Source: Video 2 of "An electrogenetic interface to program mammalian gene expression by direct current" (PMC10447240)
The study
The authors build a gene switch intended to respond to brief direct current from electrodes in the culture medium. Cells are given extra KEAP1 (a sensor of reactive oxygen species) and NRF2 (a transcription factor that KEAP1 holds back), plus a reporter gene behind a synthetic promoter with an NRF2 binding site.

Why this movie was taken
It is the non-stimulated control; a companion movie shows cells given 5 V for 20 s. Human HEK293 cells were transiently transfected with KEAP1, NRF2 and a green fluorescent reporter driven by the synthetic promoter (named slGFP in the caption, enhanced GFP in the text). Green reports expression from that promoter; the grey image appears to be transmitted light. Single panel, Zeiss LSM 980 Airyscan microscope, recorded after 72 h of culture without any stimulation. The printed clock runs from 0 to 29 sec; whether this is real recording time is not stated. Scale bar 50 µm.

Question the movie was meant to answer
How much reporter fluorescence is present in cells that received no current, and does it change during the recording?

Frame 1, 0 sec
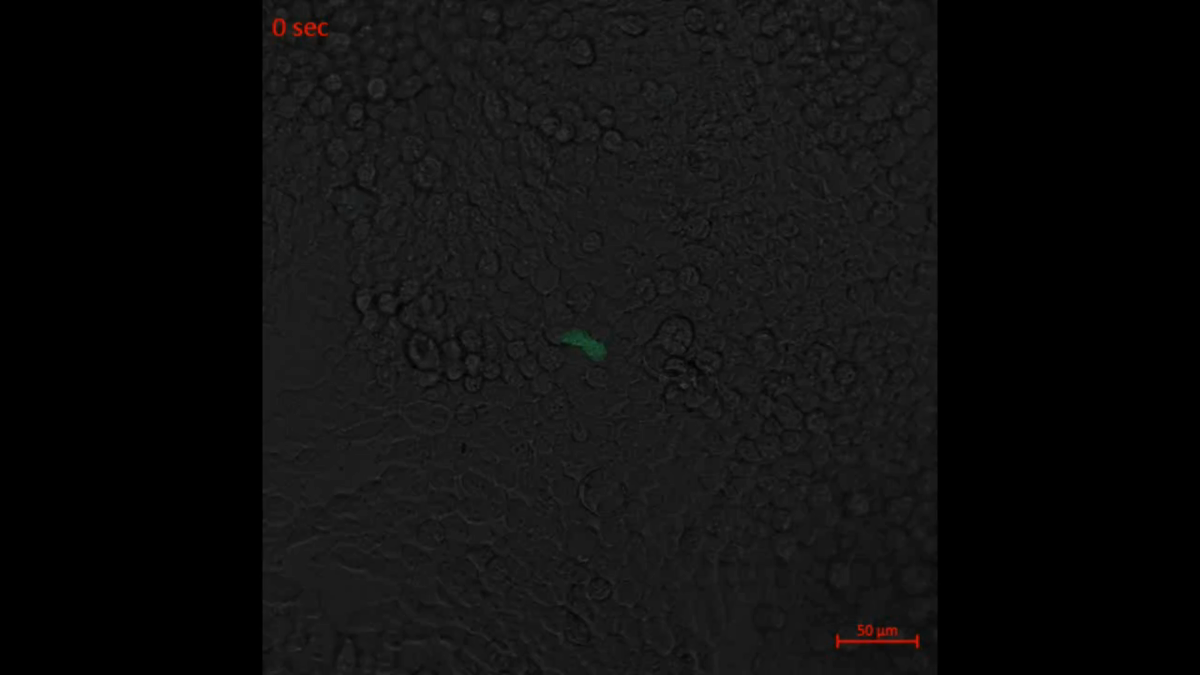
These HEK293 cells carry a redox-controlled gene switch held in its resting state, and almost none of them show reporter. From other work, KEAP1 normally binds NRF2 and hands it to a ubiquitin ligase for proteasomal destruction. When reactive oxygen species modify KEAP1's cysteines, NRF2 escapes degradation, enters the nucleus and activates promoters carrying its binding site, here the one driving GFP. Direct current is meant to supply those oxidants; this control asks how far the promoter leaks without them.

After 72 h the cells form a crowded layer, flat and spread in places, with clusters of rounded cells that could be dividing, loosely attached or dying. One elongated cell, or possibly two touching cells, about 30 µm long, is clearly filled with GFP; one or two others may hold a trace. That cell probably received many reporter copies or too much NRF2 for its KEAP1 to restrain, since transient transfection delivers plasmids unevenly, though local oxidative stress is also possible. Because GFP is long-lived, its signal records past expression rather than present promoter activity. The dark cells fit KEAP1 restraint, but without a transfection marker some may simply lack the plasmids.

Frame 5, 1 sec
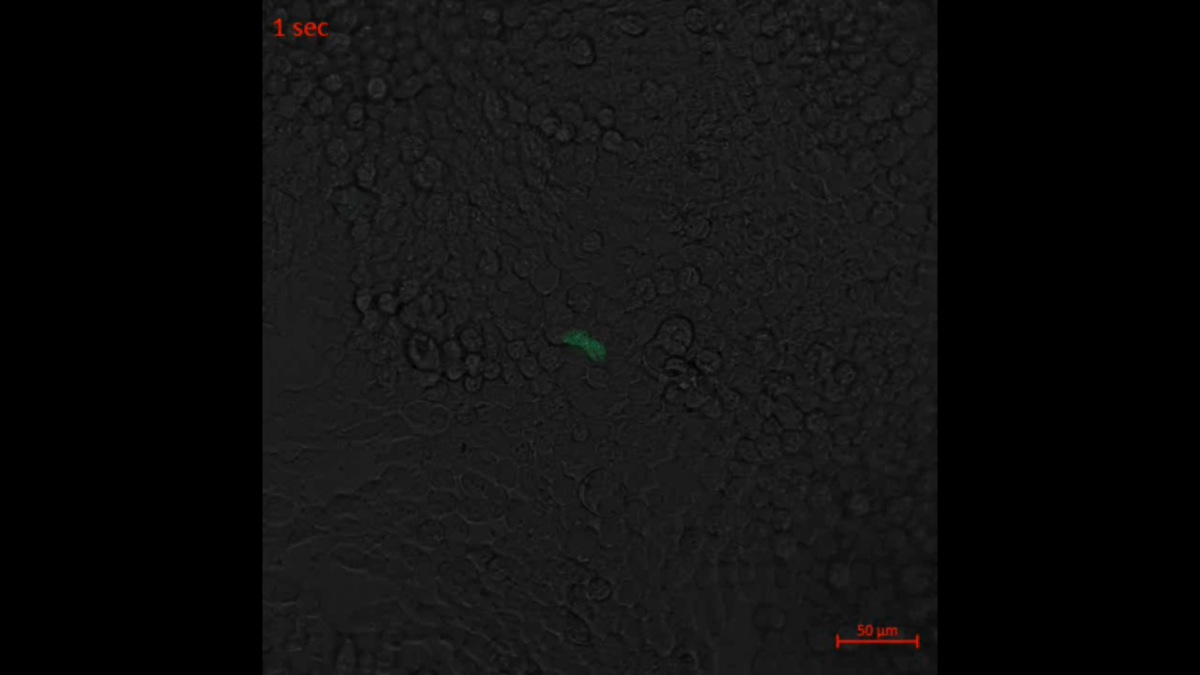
The gene switch stays at rest: the same GFP-filled cell, or pair, keeps its shape and roughly its brightness, and no neighbour has begun to show reporter. If the clock is real time, this steadiness says little about KEAP1 and NRF2, because a newly activated promoter needs transcription, translation and chromophore maturation, typically tens of minutes or more, before GFP becomes visible. It does show that the existing GFP pool is retained, with no sign of the sudden loss expected if the cell's membrane ruptured.

The surrounding cells also hold their outlines and contacts, and the rounded ones in the clusters stay in place. They are therefore not drifting freely in the medium, although this brief interval cannot tell whether they are dividing, dying or just weakly attached. Such stillness would fit a truly short interval, but it cannot establish the real recording time.

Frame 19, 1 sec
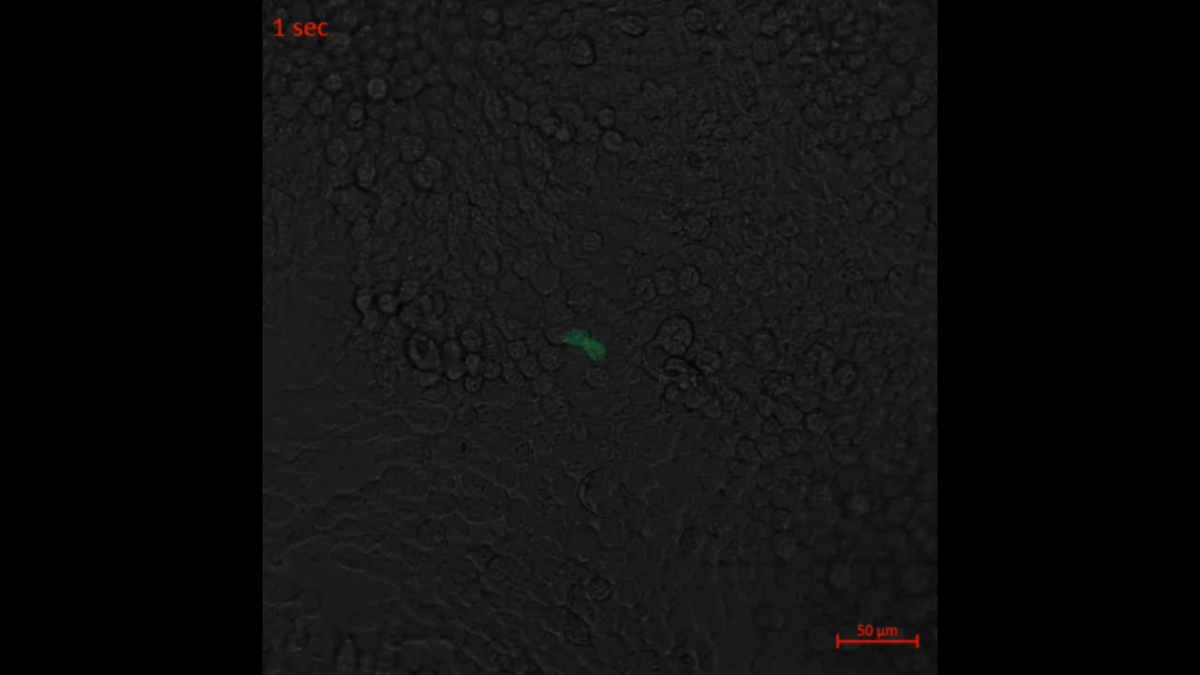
These frames cannot show the switch doing anything new, because both fall within the same printed second and come from the same recorded picture, the later one already blending into the next. The GFP-filled cell or pair therefore keeps its shape and signal, and the rounded cells hold their places, as they must. The slightly smoother signal inside the GFP-filled cell comes from that blending and is not evidence that the protein has redistributed.

Two other cells carry a barely detectable tint: a flat, angular cell up and away from the bright one, and a rounded cell beyond the upper cluster. If that is GFP rather than autofluorescence or background, it would suggest that leak varies in degree between cells, probably with plasmid dose and the local balance of KEAP1 to NRF2. Such a contrast would have been built up over the 72 h of culture before recording.

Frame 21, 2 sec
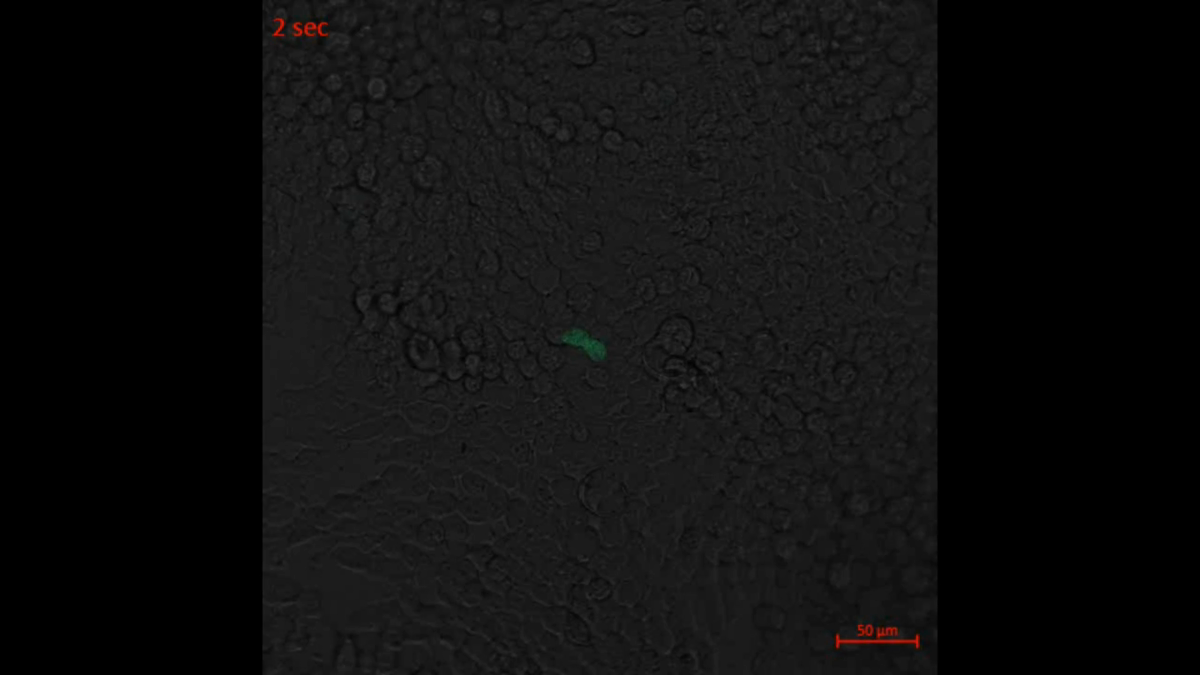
The switch remains at rest as a new picture arrives with 2 sec on the clock: GFP stays confined to the same elongated cell or pair, and no neighbour clearly switches on. The GFP-filled body has two lobes about 10-11 µm wide joined by a shallow waist of about 9-10 µm, which has not narrowed since 0 sec, so nothing is pinching in two. That shape fits two touching cells, perhaps sisters that inherited the same plasmids, or one bent cell, and does not favour either.

The faint tint now lies toward the lower edge of the flat, angular cell and is a little stronger on the rounded cell beyond the upper cluster. Both cells already carried it at 0 sec, so this is not new GFP synthesis, and at this level its position within a cell is set by image encoding. The firm evidence for leak is still the one bright cell or pair, while the surrounding cells keep their shapes and contacts.

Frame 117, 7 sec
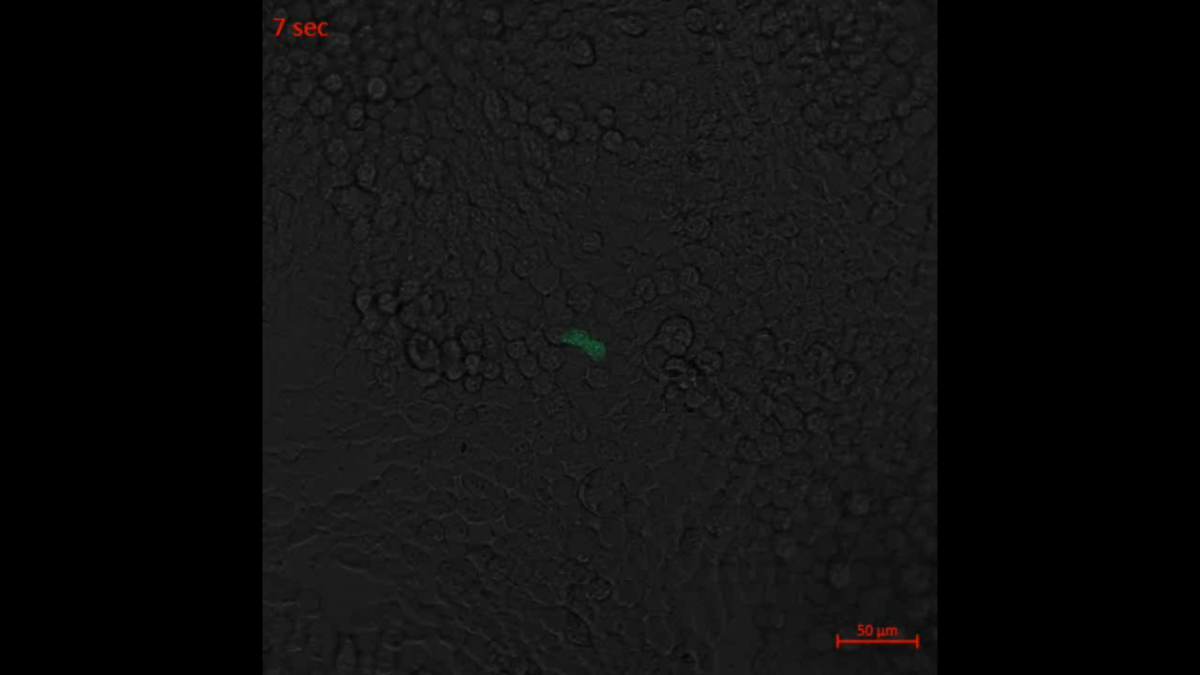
The switch stays at rest through 7 sec: no further cell gains reporter, and the GFP-filled cell or pair keeps its position and its signal to within about 2%. That body therefore holds its GFP pool, with no sign of leakage from the cell or of marked photobleaching. If the clock is real, five more seconds is still far too short for newly accumulated NRF2 to yield visible GFP, so this steadiness shows a stable baseline rather than testing KEAP1's restraint.

The waist between the two lobes keeps its width of about 9 µm, so neither division nor separation is under way. The tint on the angular cell comes and goes during these seconds and is absent at 7 sec, while that on the rounded cell beyond the upper cluster recurs. GFP could not be made and lost this fast, so the flicker reflects a source near the limit of detection and cannot be scored as leak or its absence. The neighbouring flat cells and rounded clusters keep their outlines and contacts, with no visible division, detachment or blebbing.

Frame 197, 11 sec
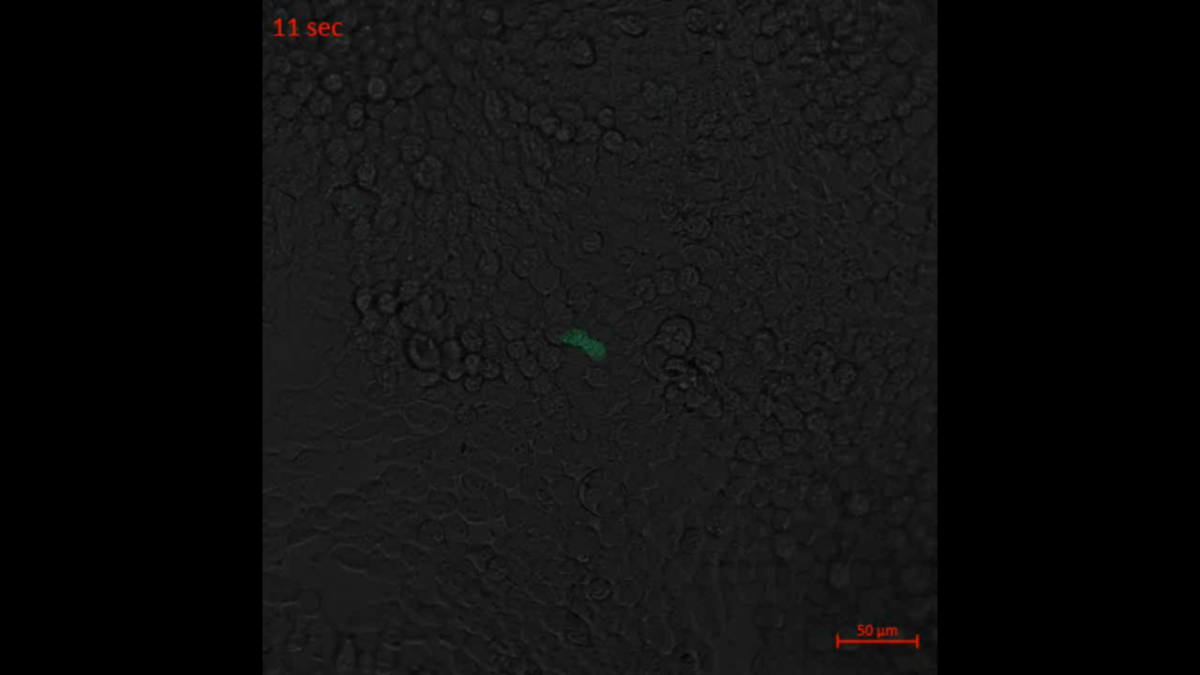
The switch remains at rest through 11 sec: the GFP-filled cell or pair keeps its outline and overall signal, and no neighbour clearly switches on. The existing reporter pool is therefore still retained, with no net gain or loss large enough to see. Its fine interior pattern changes with each new picture, as noise would, so it does not show GFP redistributing.

The faint tint has returned over the same flat, angular cell, and the rounded cell beyond the upper cluster carries it again too. A low, constant GFP level that compression sometimes erases would explain its return to the same cells better than new synthesis, which could not switch on and off within seconds. Autofluorescence remains possible. If it is GFP, KEAP1 restraint probably fails by different degrees in different cells. The surrounding flat cells and rounded clusters keep their shapes and contacts.

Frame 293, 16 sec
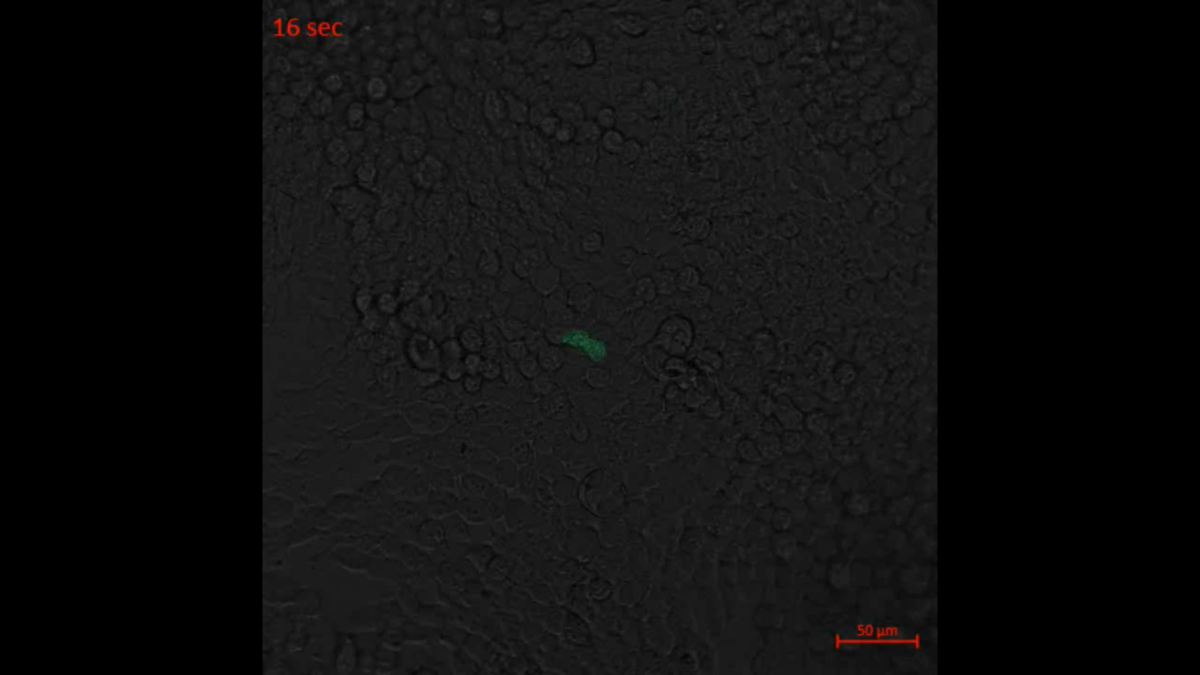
The switch stays at rest through 16 sec: GFP remains confined to the same elongated cell or pair, whose overall signal neither climbs nor drains away, and no neighbour visibly joins it. The stable reporter pool and unchanged cell contacts still describe a baseline laid down before recording, rather than KEAP1 and NRF2 activity during it.

The waist between the two lobes stays at the same place and about 9 µm wide. A fixed constriction fits two touching cells or one bent cell, and it does not deepen as it would in cytokinesis, although that process would move little in seconds if the clock is real.

The rounded cell beyond the upper cluster keeps a barely detectable tint throughout this interval, while that of the angular cell weakens and returns. Both may hold a trace of leaked GFP, but autofluorescence or residual colour from compression would look the same, so the bright body remains the only secure leak.

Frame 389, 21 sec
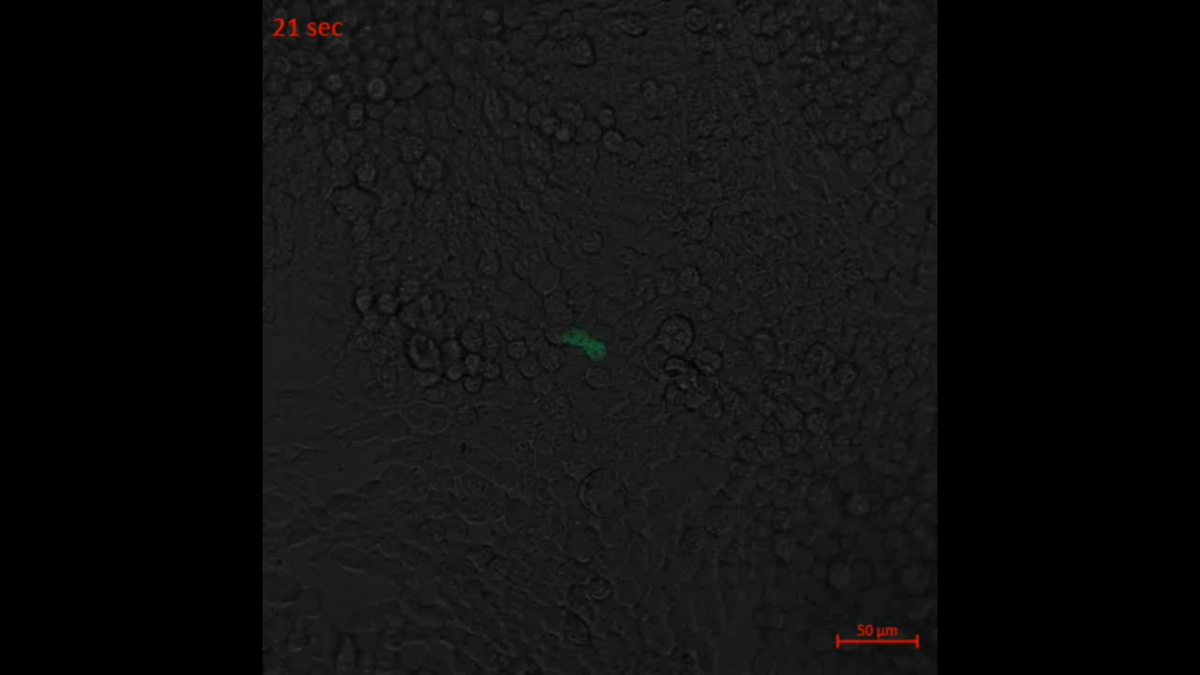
The switch remains at rest through 21 sec: GFP is still confined to the same elongated cell or pair, with no sustained gain or loss of signal, and no neighbour clearly joins it. The waist between its two lobes stays in place without deepening, which again fits touching cells or one bent cell rather than progressing cytokinesis. Its patchier interior comes and goes within a second, so it does not show GFP moving.

In other work, blue excitation of cultured cells raised hydrogen peroxide within five minutes (PMC8718804), so imaging could in principle nudge KEAP1. The neighbouring cells show no blebbing or retraction that would suggest strong light damage, but milder oxidation would be invisible here, and any resulting GFP would appear much later if the clock is real. The faint tint flickers on both doubtful cells: the angular cell's is strongest near 20 sec and gone by 21 sec, and the rounded cell's drops out once and returns. Neither grows, and both remain uncertain as leak.

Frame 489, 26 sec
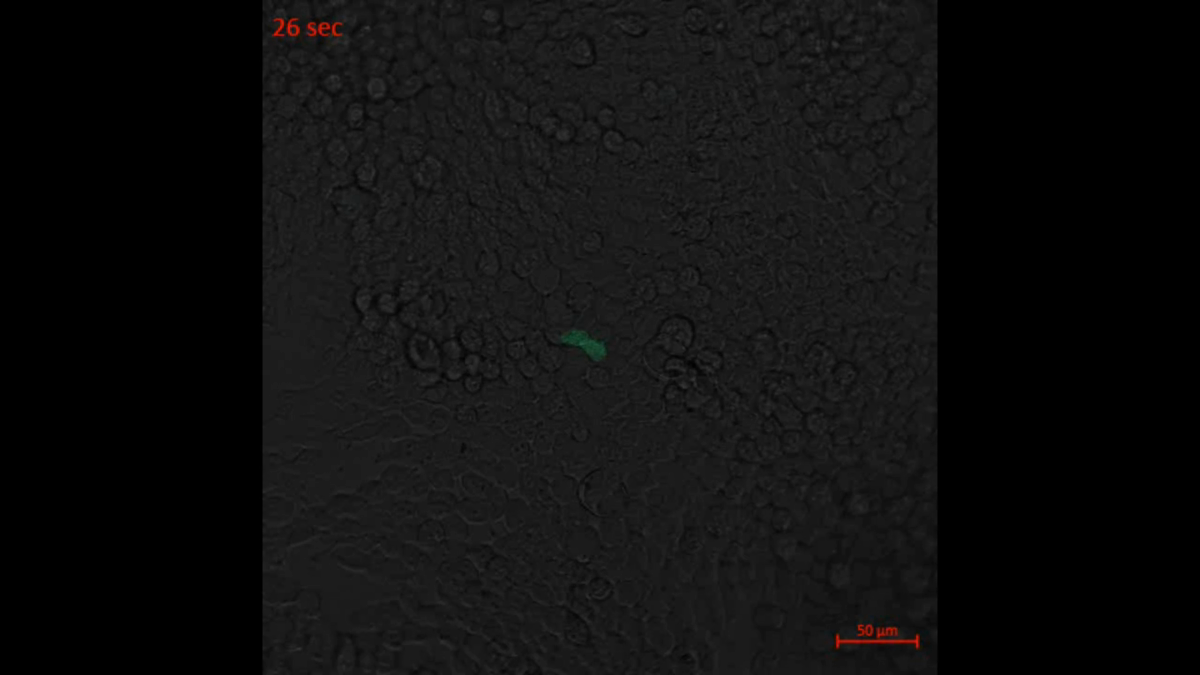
The switch stays at rest through 26 sec: GFP is still held in the one elongated cell or pair, with no net gain or loss, and no neighbour clearly switches on. The waist between its lobes is still about 9 µm wide and its interior is smoother only within the earlier flicker, so neither cytokinesis nor GFP redistribution is indicated.

The faint tint is back over the same flat, angular cell, and on the rounded cell beyond the upper cluster it has dropped out and returned. Its repeated return to these two cells makes a weak, fixed source in each more likely than random noise, but low-level leaked GFP and autofluorescence still cannot be separated.

Nearly all the cells in this crowded layer therefore show no clear reporter without current, which suggests low leak. How tightly KEAP1 restrains NRF2 remains unknown, because the fraction of cells carrying all the plasmids is not shown.

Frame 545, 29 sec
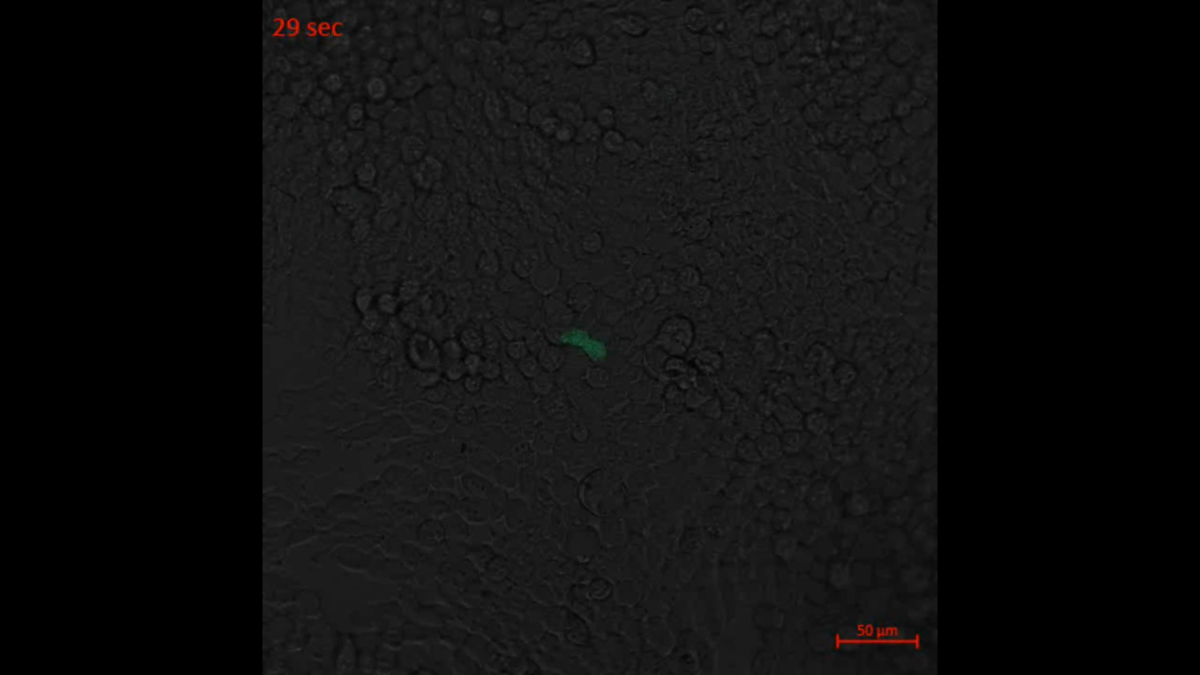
The switch ends the recording as it began, at rest: GFP is still held in the one elongated cell or pair, with its signal within about 2% of that at 0 sec, and no neighbour has clearly switched on. The waist between its lobes has kept its place and its width of about 9 µm, so it shows neither cytokinesis nor separation. The surrounding flat cells and rounded clusters also keep their contacts.

The angular cell's tint has faded once more, while a trace remains on the rounded cell beyond the upper cluster; neither can be counted securely as leak.

For the movie's question, unstimulated cells show little reporter, and it does not change during the clip. That reporter is what the promoter yielded over 72 h of culture, probably where plasmid dose or NRF2 outran KEAP1. If the clock is real, 29 sec is too short to reveal new induction, so the control's weight lies in this low baseline, from a single field with unknown transfection efficiency.

